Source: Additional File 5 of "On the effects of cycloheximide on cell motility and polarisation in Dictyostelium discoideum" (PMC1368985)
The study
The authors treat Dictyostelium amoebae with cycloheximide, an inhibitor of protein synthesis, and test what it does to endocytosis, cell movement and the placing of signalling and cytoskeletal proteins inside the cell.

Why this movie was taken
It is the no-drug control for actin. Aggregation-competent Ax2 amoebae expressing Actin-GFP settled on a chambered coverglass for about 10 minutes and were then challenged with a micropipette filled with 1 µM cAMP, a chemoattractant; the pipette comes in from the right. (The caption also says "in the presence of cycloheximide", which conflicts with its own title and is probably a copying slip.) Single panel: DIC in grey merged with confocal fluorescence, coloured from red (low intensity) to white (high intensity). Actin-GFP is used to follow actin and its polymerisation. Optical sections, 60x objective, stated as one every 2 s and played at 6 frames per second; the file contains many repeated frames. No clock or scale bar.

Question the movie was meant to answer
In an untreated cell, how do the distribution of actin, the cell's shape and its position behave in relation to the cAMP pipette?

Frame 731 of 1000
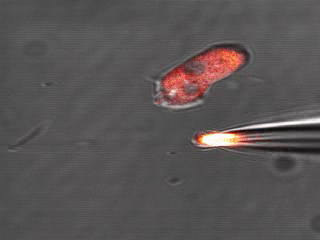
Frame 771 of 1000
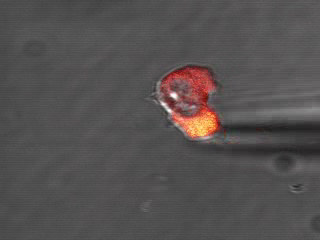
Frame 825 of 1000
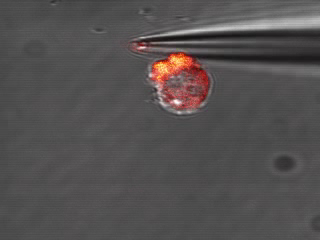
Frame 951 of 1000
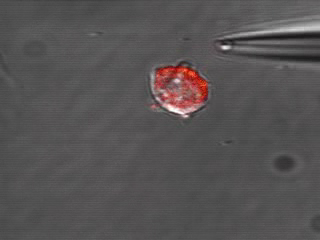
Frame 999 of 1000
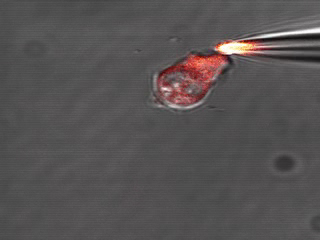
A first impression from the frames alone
Bleb-like lobe that may leave an actin arc at its base. At 951 a small bump with no Actin-GFP sits above a bright rim. By 970 a larger, dim lobe bulges past a brighter curved actin band lying across its base, roughly where the old edge was. This is the arrangement expected when membrane detaches and balloons outward, leaving the old cortex behind as an actin scar, with only soluble probe filling the new space. By 999 the lobe has been absorbed into an actin-rich pseudopod. From other work, Dictyostelium can chemotax with blebs as well as actin-driven pseudopods, so this untreated cell may switch modes within one response. The alternative is a fold or arched lobe partly above the optical section.

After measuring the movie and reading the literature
Dim bulge: bleb or out-of-focus pseudopod, unresolved
In one of twelve responses of a single amoeba, a rounded, dim bulge with a bright actin band at its base appears and then fills with actin; its gradual growth and early lack of label lean towards an ordinary protrusion that starts outside the optical section, but a brief bleb cannot be excluded.

The deciding tests, a z-stack, a membrane marker or myosin II-null cells, cannot be run on this file, so the cause stays open.

What the first reader saw is real, but it is one event: of 12 protrusion episodes in this one cell, only this one begins with a nearly unlabelled lobe. After the pipette moves to the upper right, actin brightens along the facing rim, a small bump without Actin-GFP rises above it, and over the next images it becomes a rounded lobe with a bright band across its base.

A bleb should expand abruptly, hold actin at cytoplasmic level and leave a fading scar. Published blebs in cAMP-guided Ax2 cells are usually complete within one frame at 2 frames per second, with control scars of about 4 s half-life; bleb actin equals cytoplasm. Here the DIC edge advances over about five images, nominally 10 s, and slows. The outer lobe lacks GFP at first; later the lobe exceeds the cell median. The band loses at most 18% in the ~6 s before it merges with the filling lobe.

These points lean towards a protrusion that started outside the optical section or was very thin. The film proves that this can happen: at 629-669 a process obvious in DIC carries almost no GFP for about 16 s, then lights up from its tip and becomes an actin-rich protrusion.

Several results go against my reading. That comparison process began labelled and then lost its label, so it is not the same sequence. I first took the onset of pipette-tip glow as a sign of height; checked over all episodes it fails, since many fully labelled protrusions began while the tip was not glowing. At 965 the lobe is near cytoplasmic level, 0.75 of the median in the fixed box and about 0.9-1.4 on rays, as a bleb should be. Body texture shows no focus change. The colour table compresses bright values, which could hide fading.

No similar lobe was found in sampled frames of four other movies. The source paper reports only polymerisation next to the pipette. Fig. 3G stops at 144 s, well before this event near 380 s, and Fig. 2 and supplement S1 do not address it.

I put the off-section or emerging protrusion at about 60% and a brief bleb at about 30%. Either is ordinary: actin caps facing the pipette are the paper's own result, and combined bleb and pseudopod movement is described. Interest is low.

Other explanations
1. Genuine bleb soon overtaken by an actin-filled pseudopod: about 30%. For: smooth round outline; stationary band at the old edge; decelerating growth; unlabelled outer margin; near-cytoplasmic level at 965; 1 of 12 is compatible with a rare event. Against: growth over ~10 s, whereas blebs are typically complete in one frame at 2 frames/s and control scars under agarose have a half-life of 4 +/- 1 s (PMC7007555); bleb actin should equal cytoplasm (PMC13064307), but the lobe's outer part is emptier at 955-959 and the lobe later exceeds it; no separate thin new cortex is resolved at the lobe edge.

2. Very thin in-section hyaline pseudopod that thickens and gains actin late: about 7%. For: dim then filled. Against: no thickness data, so not separable from the main reading.

3. Splice, channel shift or colour-table artefact: about 3%. Against: regular image steps, GFP and DIC edges agree to ~1 px before the event. False dark interiors from white saturation do occur at 359-369 and 415-419, but there the blue channel is white; in this lobe it is near background.

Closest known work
Nearest, PMC7007555 (opened at passages): Ax2 cells chemotaxing to cAMP with an F-actin reporter; blebs expand abruptly, start free of F-actin and leave a fading scar, while pseudopods expand steadily, and both occur under soft agarose. Same: lobe, basal arc, cAMP. Differs: agarose overlay, F-actin probe, fast imaging; our lobe is slower and its arc barely fades. Left as new: at most one possible bleb in an unconfined cell at a micropipette, unproven.
PMC13064307 (opened at passages): unconfined cells at a cAMP pipette; uses actin level to separate actin-filled rounded protrusions from blebs. Differs: coronin-null cells.
PMC6375592 (opened at passages): membrane leaves a stationary cortex that dissipates. Differs: membrane marker, under agarose.
PMC5800805 (opened at passages): pseudopods and blebs in SCAR/WASP mutants under agarose.
PMC5051935 and PMC5532237: abstracts only.

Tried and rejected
Pipette glow as a height clue: rejected, because many labelled onsets occurred with a non-glowing tip. DIC-minus-GFP area as an automatic counter: dominated by the DIC halo (327-334 px at 945-955, before there is a sizeable lobe), useful only for the large 629-669 process. Body DIC texture as a focus index: no clear change (std 29-35). Bumps beside the ABP120 control cell: at least one is a particle that drifts away. The GFP-free cone at 915-945 follows a labelled protrusion and may be a retracting process, so it is not counted. Second small bump at 979-985: too weak to assign.

